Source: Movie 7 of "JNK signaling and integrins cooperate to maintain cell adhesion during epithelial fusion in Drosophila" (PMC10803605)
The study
In dorsal closure, the lateral epidermal sheets on each side of the embryo move towards the dorsal midline, over a gap covered by the amnioserosa, a flat extraembryonic epithelium. The authors film living embryos to ask how JNK signalling and integrins act in this process.

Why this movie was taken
It tests interference with JNK. Puckered (Puc), a phosphatase that inhibits JNK, is overexpressed with Dau-Gal4, described as an epidermal driver (label: Mys-GFP; Dau-Gal4 / UAS-Puc). A companion movie shows Mys-GFP; Dau-Gal4/+ without extra Puc. Mys-GFP reports the integrin beta subunit Myospheroid; its intensity is shown in a Fire colour table (dark blue low, through red and orange, to yellow-white high). Single panel, time-lapse confocal, dorsal view, anterior left, late stages of closure. The printed clock runs from 00:00 to 09:48, most likely hours:minutes, about 12 min per frame. Scale bar 30 µm.

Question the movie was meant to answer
When Puc is overexpressed, where is Mys-GFP found over time, and how do the epidermis and amnioserosa behave?

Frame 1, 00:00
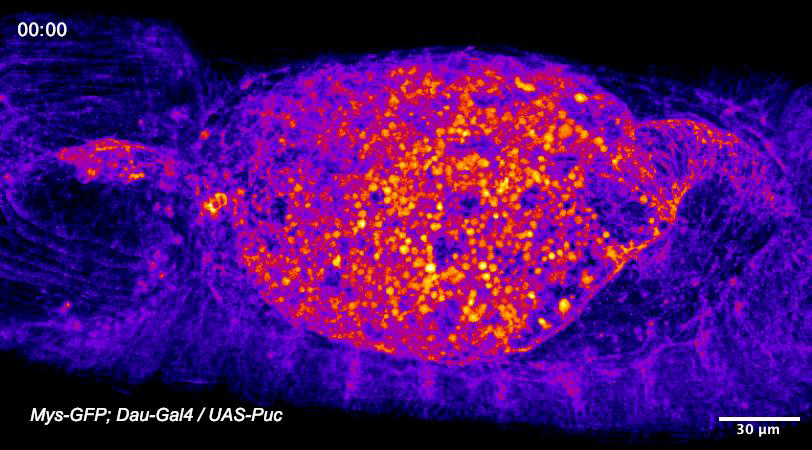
Dorsal closure joins two sheets of epidermis over the amnioserosa, the flat epithelium that covers the yolk. Normally, amnioserosa cells contract apically and leave the surface, while JNK signalling in the leading-edge epidermis supports an actomyosin cable, Dpp expression and stronger adhesion to the amnioserosa (PMC9574642); zippering at the two corners (canthi) then seals the midline. Integrins, αβ dimers containing Mys, help hold the amnioserosa to the epidermal margin and the yolk cell. JNK also induces Puc, its own inhibitor, so extra epidermal Puc should weaken JNK there and test whether integrin distribution and attachment suffer.

Here the embryo is still widely open, with a rounded, granular field about 160 by 115 µm. The granules are a few micrometres across and just as abundant in the companion control, so they are probably yolk seen through the amnioserosa, whose own Mys adds to the signal. The thin enriched line at the posterior follows this field, while the faint flank margin lies roughly 20-35 µm beyond it and columnar, gut-like epithelium shows between. A dim strip lies beyond the yolk in the control too, so this alone does not prove detachment. No Mys-rich seam marks either canthus. Anteriorly, a Mys-rich tongue, also present in the control, is probably exposed amnioserosa, and ring-like bodies nearby may be haemocytes carrying debris. Faint segmental muscle-attachment stripes are already present; in the control they appear near 01:48, so this embryo is probably 1.5-2 h further on.

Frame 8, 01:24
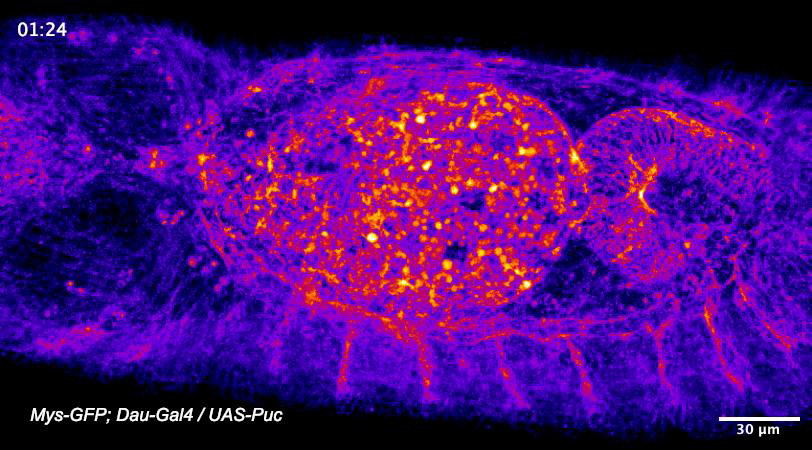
Puc-overexpressing tissues are still remodelling: the Mys-rich field contracts across the midline, its width falling from roughly 115 to 95 µm, and tapers anteriorly. The anterior patch, continuous with this field, thins into a strand and shortens posteriorly until only small foci remain. The control loses the same tongue by this clock time, so it is probably exposed amnioserosa shrinking as the head flanks meet, a step that extra Puc has not blocked.

What is missing is a leading-edge line. In the control, Mys sharpens at both canthi at about the time the muscle stripes appear, and then traces both epidermal edges. Here the stripes are already well formed, yet neither canthus has a seam and no continuous line joins the field to the epidermis. Integrin is therefore probably reduced or disorganised at the amnioserosa-epidermis boundary, although a faint line could escape detection.

Over the amnioserosa, granules become sparser and more clustered, which fits yolk moving inward or a focus shift. The smooth posterior contour now stands clear of columnar cells around a lumen, perhaps the hindgut.

In one flank, Mys strengthens in segmentally repeated stripes, probably muscle-attachment sites, where integrins normally accumulate. Differentiation continues while the dorsal side remains open.

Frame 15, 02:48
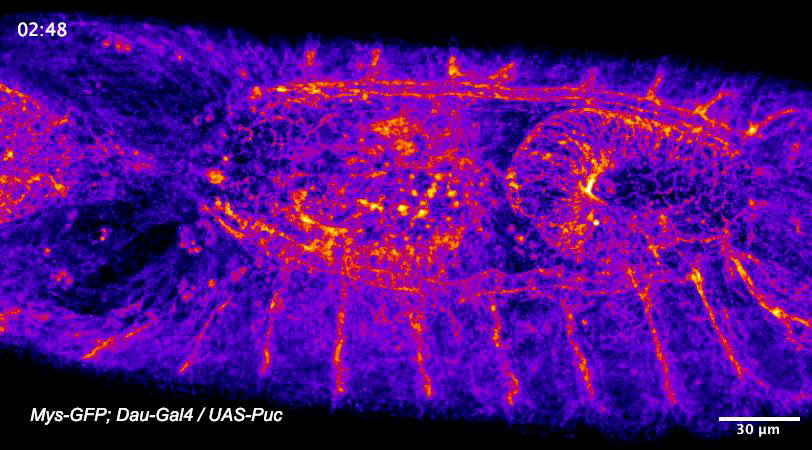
The two epidermal flanks keep converging despite extra Puc, but the tissue behind the head starts to come apart. From about 02:24 a sharp-edged, Mys-poor space opens in the dorsal sheet on the flank with the clearer stripes, where rows of elongated cells converge on the anterior end of the opening. By 02:48 it is a slit roughly 40 by 10 µm with ring-bearing cells, probably haemocytes, at its rim. No such space appears in the control, so this is probably the first dorsal hole, although what lies within it is unclear.

Longitudinal Mys-rich bands just medial to the attachment stripes draw from roughly 95 to 70 µm apart. The control has matching bands 10-20 µm lateral to a separate, brighter leading-edge line. They are therefore probably rows of heart-forming cells, which concentrate βPS integrin on their leading side as they migrate (PMC3305622), rather than the epidermal edge. That inner line, which in the control already runs into both canthi, is not distinguishable here.

Stripes lengthen and brighten on one flank as short spurs appear on the other, so muscle attachments still gather integrin. Between the bands, the granular field shortens from about 140 to 105 µm, probably as yolk sinks or is enclosed by midgut. At the front, a meshed Mys-rich tissue spreads back from about 02:00, probably developing head tissue.

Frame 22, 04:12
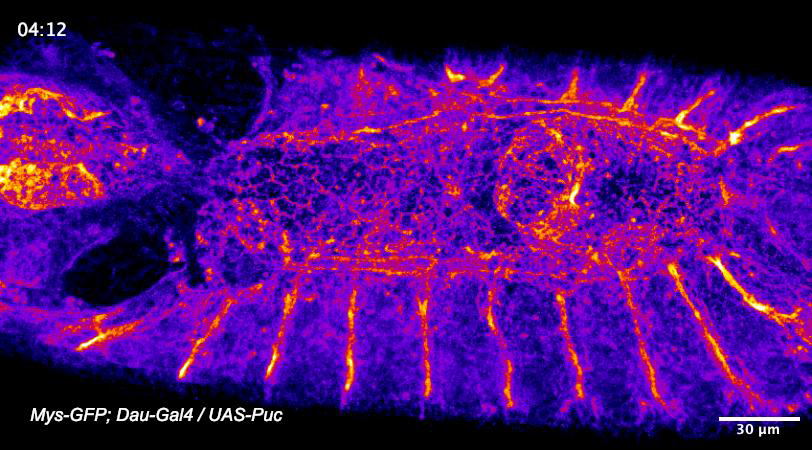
The flanks keep converging: the bands close from roughly 65-70 to 50-55 µm apart. Over a similar spacing the control's bands first move at a comparable pace, near 10 µm per hour, so extra Puc has not obviously slowed the trunk flanks yet. The difference is at the boundary. In the control at this clock time a continuous Mys line edges both flanks and runs into zippered seams at the canthi; here no such line or seam is visible.

The dorsal sheet also parts on the second side. A Mys-poor space opens behind the head at 03:00, facing the earlier one across the midline, and widens rapidly until about 03:48. Ring-bearing cells, probably haemocytes, move along its edge and within it. Sharp rims, sudden onset on both sides and absence in the control favour tissue separation; haemolymph or brain lobes could lie beneath. Whether tension or a pushing organ opened the holes is not shown.

Between the bands, the granular signal fades and a mesh of Mys-outlined cells spreads from anterior to posterior. This favours midgut epithelium enclosing sinking yolk, though compacted amnioserosa or a focal shift is possible.

Mys also rises in paired masses within the head, perhaps pharyngeal muscle, and along the segmental stripes, so muscle attachments keep maturing despite JNK interference.

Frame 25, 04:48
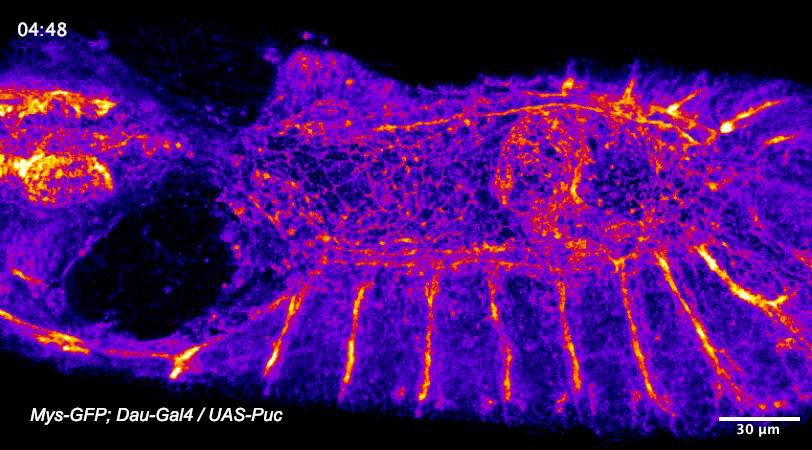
The anterior dorsal side is opening rather than sealing, while the trunk flanks barely converge: their Mys-rich bands stay about 50-60 µm apart. In the control, bands pass quickly through this spacing (about 68 to 55 µm in the same 36 minutes) as both canthi zipper, so closure fails here at the stage when sealing should accelerate.

The Mys-poor space behind the head grows from roughly 40 by 25 to 65 by 50 µm, doubling in area, with a large step in the last 12 minutes. Its thin posterior border is lost as it reaches the trunk tissue, whose front edge recedes and carries ring-bearing cells along its rim. The neighbouring flank bows outward, and its most anterior muscle-attachment stripe shortens and tilts into the rim. Across the midline, the other flank's front end bunches into a shoulder.

Displacement of both flanks suggests poor anterior anchorage, so tension could be pulling tissue back, as expected if the epidermis no longer holds the amnioserosa; a bulging organ could also push it aside. Smooth paired outlines and faint internal lines make emerging brain lobes plausible.

The control shows no comparable opening, which links it to extra Puc, though with one embryo each and no direct readout of JNK. Mys stays strong at most trunk attachments, so integrin is not lost generally.

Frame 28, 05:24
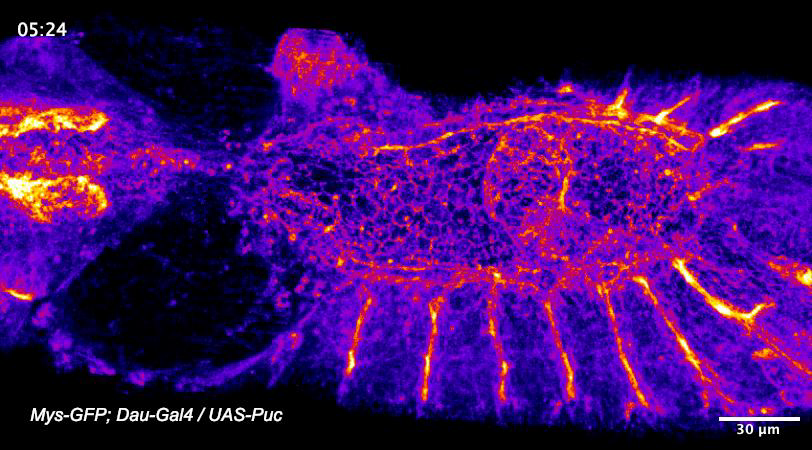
The anterior epidermis is giving way while the trunk holds. The Mys-poor space lengthens from about 65 to 90 µm, and the epidermal strip bounding it laterally thins and slides outward. Its muscle-attachment focus reaches the edge by 05:12 and is gone by 05:24, leaving ring-bearing cells, probably haemocytes, along the rim. The first trunk stripe beside it shortens, then disappears. Rolling out of view explains these losses better than integrin being removed, because neighbouring attachments stay strong; head muscles and trunk bands also shift about 5 µm the same way, so part of this is the whole embryo turning. Across the midline, the shoulder bulges into a Mys-rich knob, consistent with untethered epidermis bunching up.

A median strand still joins the head masses to the trunk, probably the foregut; Mys-poor masses on both sides of it fit brain lobes becoming exposed. Retraction under tension and pushing by these organs remain possible together.

The trunk bands stay roughly 45-60 µm apart, so convergence has nearly stalled, whereas the control's epidermal edges are now under 20 µm apart. Between the bands the mesh resolves into closely packed polygonal cells about 5 µm across, favouring midgut epithelium. Amnioserosa is not identifiable as a continuous sheet, so whether it has broken up, sunk or been compacted remains open.

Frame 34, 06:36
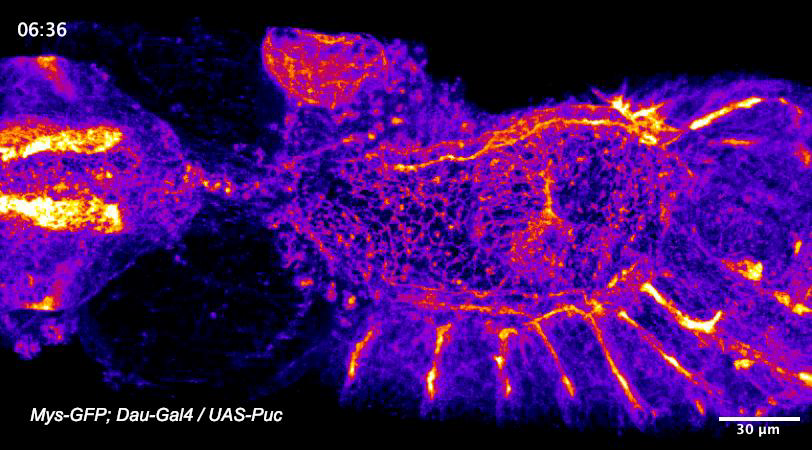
Anterior epidermis finishes slipping off the sides of the head-trunk gap. The thin strip bordering one Mys-poor mass fragments by about 05:48 and is almost gone by 06:12, leaving a smooth outline. Puncta inside that mass barely move, favouring a solid organ, probably a brain lobe, over haemolymph. Across the midline, the knob widens from about 30 to 45 µm and gains Mys-rich strands, consistent with retracted epidermis, perhaps with muscle, bunching up. Scattered rounded cells along its base could be haemocytes or shed amnioserosa cells.

The trunk is now affected too. Several anterior muscle-attachment stripes shorten as their dorsal ends draw about 10-15 µm away from the longitudinal band, while spurs on the other flank crowd together. Head muscles and both trunk bands shift laterally together by some 8-10 µm, so the embryo is rolling; separation of the stripes from their neighbouring band is the better sign that the body wall itself is retracting or tilting. Mys stays strong in the stripes, so integrin loss there does not explain it.

The bands keep their spacing beside the polygonal gut epithelium, as expected if they are stranded rows of heart cells. In the control the epidermis has sealed by about 06:00.

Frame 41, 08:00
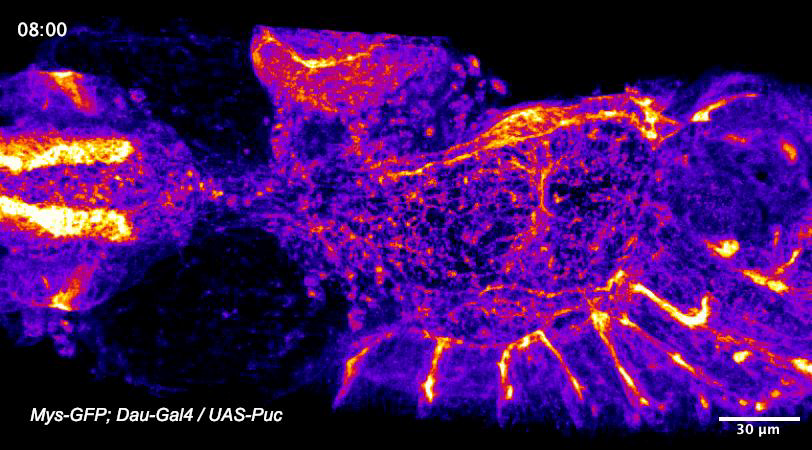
The flanks remain unsealed and hold apart rather than converging, although attachments still mature. Along one flank, the dorsal ends of the muscle-attachment stripes become linked by a thin, scalloped Mys line, with two neighbouring stripes joined in an arch by about 07:12. This line probably marks the body-wall margin or dorsal muscle ends. It lies up to 15 µm lateral to the longitudinal band, which breaks up and dims, supporting the view that the band was not the epidermal edge. The stripe ends drift only about 5 µm farther from the opposite band, and the head shifts the same way by a similar amount, so further active retraction is not demonstrated here.

Across the midline, the knob spreads from about 45 to 70 µm and gains a bright curved line, perhaps folded epidermis or displaced muscle attachments. The adjacent band thickens into a spindle, consistent with tissue bunching, while rounded cells, haemocytes or shed amnioserosa cells, shift around the knob's base.

In the exposed gut, the polygonal outlines become more punctate as a transverse Mys line lengthens, possibly a midgut constriction beginning, though a focal shift could contribute. Mys also rises in head muscle, so JNK interference has not prevented integrin enrichment there.

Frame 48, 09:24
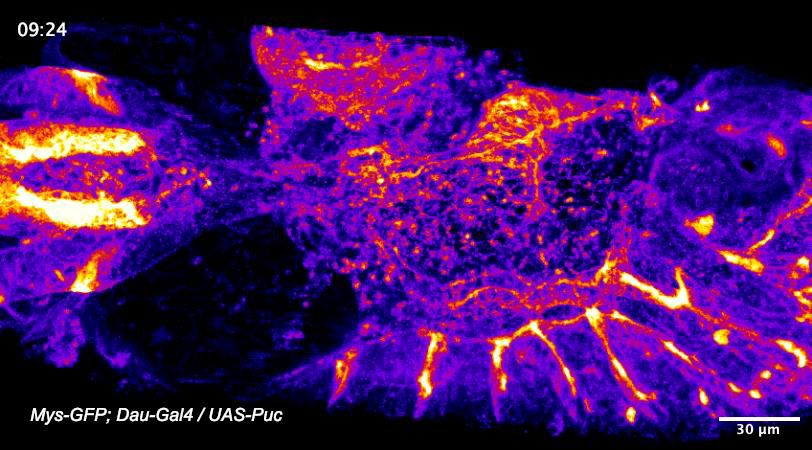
The dorsal side still does not seal, and reorganisation shifts to tissue beneath the retracted epidermis. Beside the exposed gut, the Mys-rich spindle swells steadily from about 15 to 25 µm thick and opens into a lattice of crossing strands. That texture suggests visceral muscle or folded gut wall, perhaps with heart cells, so I would revise my reading of it as simple tissue bunching.

The transverse line joins this lattice and lengthens until about 09:00, then fades; no deepening indentation accompanies it, which weakens my constriction idea. In the last 12 minutes, it dims together with the adjacent band and the knob's curved line, so movement out of focus is likelier than integrin loss.

Across the midline, the most anterior attachment stripe looks shorter and the scalloped line fades between anterior stripes but persists posteriorly, probably for the same reason. The stripe ends do not move farther from the midline, so the body wall appears to have settled in its displaced position. Strong Mys at the remaining attachments argues against general integrin depletion despite extra Puc.

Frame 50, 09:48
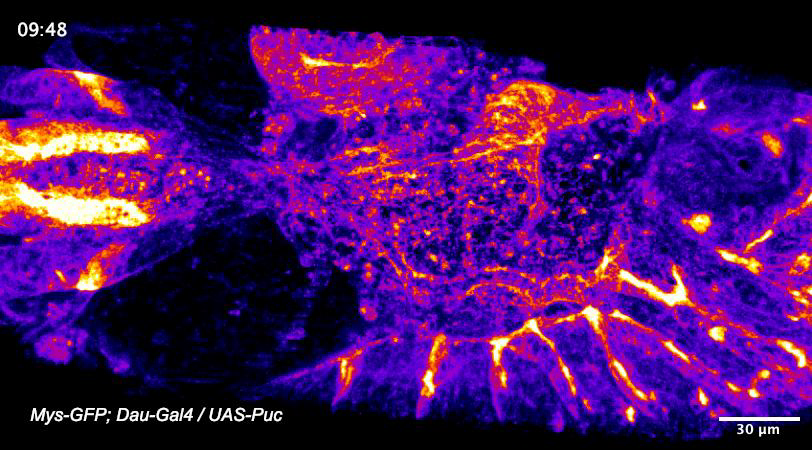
The embryo reaches the end of the movie still dorsally open, with the anterior body wall displaced laterally and the gut and probable brain lobes exposed. Little moves in these 24 minutes: the attachment stripes hold position with strong Mys, and the Mys-poor masses keep their outlines.

The transverse gut line and the knob's curved line, dim at 09:24, brighten again, which supports tissue moving through focus rather than integrin loss. A thin margin line is also visible again between the most anterior stripes. Beside the gut, longitudinal strands become clearer and meet the transverse line, probably as visceral muscle fibres. Behind the head muscles, a chain of Mys foci along the probable foregut breaks into scattered puncta, again possibly a focal change.

Overall, extra Puc coincides with a missing Mys line at the leading edge, dorsal holes, failed sealing and anterior retraction, while Mys enrichment at muscle attachments persists. The control, sealed since about 06:00, ends with bright stripes from the two sides meeting at the midline. This fits JNK being needed to keep the epidermis joined to the amnioserosa, but it is one embryo of each genotype, JNK activity is not reported, and the movie cannot say whether integrin loss or detachment came first.

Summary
In dorsal closure, amnioserosa contraction and JNK-dependent leading-edge functions bring the epidermal flanks together, while integrins help hold the two tissues to each other. Extra Puc should weaken epidermal JNK. At 00:00 the dorsal side is widely open, with a granular field that is mostly probable yolk beneath amnioserosa. Until about 04:12 longitudinal Mys bands, probably heart-forming cells, converge from about 95 to 50-55 µm apart, much as in the control, and segmental muscle attachments brighten. No Mys-rich leading-edge line or canthus seam forms. From about 02:24 a hole opens behind the head on one flank, and from 03:00 on the other. Convergence then stalls at about 50-60 µm. By 06:12 anterior epidermis has largely slipped off one side, exposing probable brain lobes, partly as the embryo rolls, while a Mys-rich knob bunches on the other. Polygonal, probable midgut epithelium occupies the trunk opening by 05:24. A scalloped line later links the attachment stripes (08:00), and at 09:48 the embryo is still open, whereas the control sealed by about 06:00.

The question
Largely answered for Mys and the epidermis. Mys-GFP accompanies the amnioserosa early, though yolk dominates that signal, then appears in longitudinal bands and segmental attachments (02:48), and finally most strongly in probable pharyngeal muscle, body-wall attachments and gut-associated strands (08:00, 09:48). In the control it also traces both leading edges and the zippered seam from about 02:00; here that line is not distinguishable. Integrin is therefore missing or disorganised selectively at the closing boundary, not lost generally. The flanks approach at first, but holes open behind the head, sealing fails and the anterior epidermis retracts. This fits detachment of epidermis from amnioserosa, since JNK normally strengthens that adhesion (PMC9574642). Amnioserosa itself is not traceable as a sheet after yolk and gut overlap it, so its contraction and fate remain unclear. One embryo per genotype and no JNK reporter limit the causal claim.

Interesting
First, trunk bands converge at about the control's pace until roughly 04:12 and fail when zippering should finish the job. Approach may thus depend less on epidermal JNK than sealing does. I am fairly confident of the timing, less of the cause; an amnioserosa membrane marker with a JNK reporter would show whether detachment precedes the stall.

Second, separation begins behind the head while the posterior trunk holds. In the companion mys mutant a hole also forms anteriorly, suggesting this region bears high tension or is weakly anchored, though failed head involution or pushing brain lobes could contribute. I am confident of the opening, not its cause. Laser cuts at the anterior margin, with epidermal and neural markers, would distinguish pulling from pushing.

Third, muscle attachments accumulate Mys in both embryos, so their maturation seems not to require sealing or strong epidermal JNK, and integrin at the leading edge may be regulated separately. I am fairly confident of the enrichment; a muscle marker, the tendon marker Stripe and restored epidermal integrin would test whether JNK acts through Mys at the boundary.

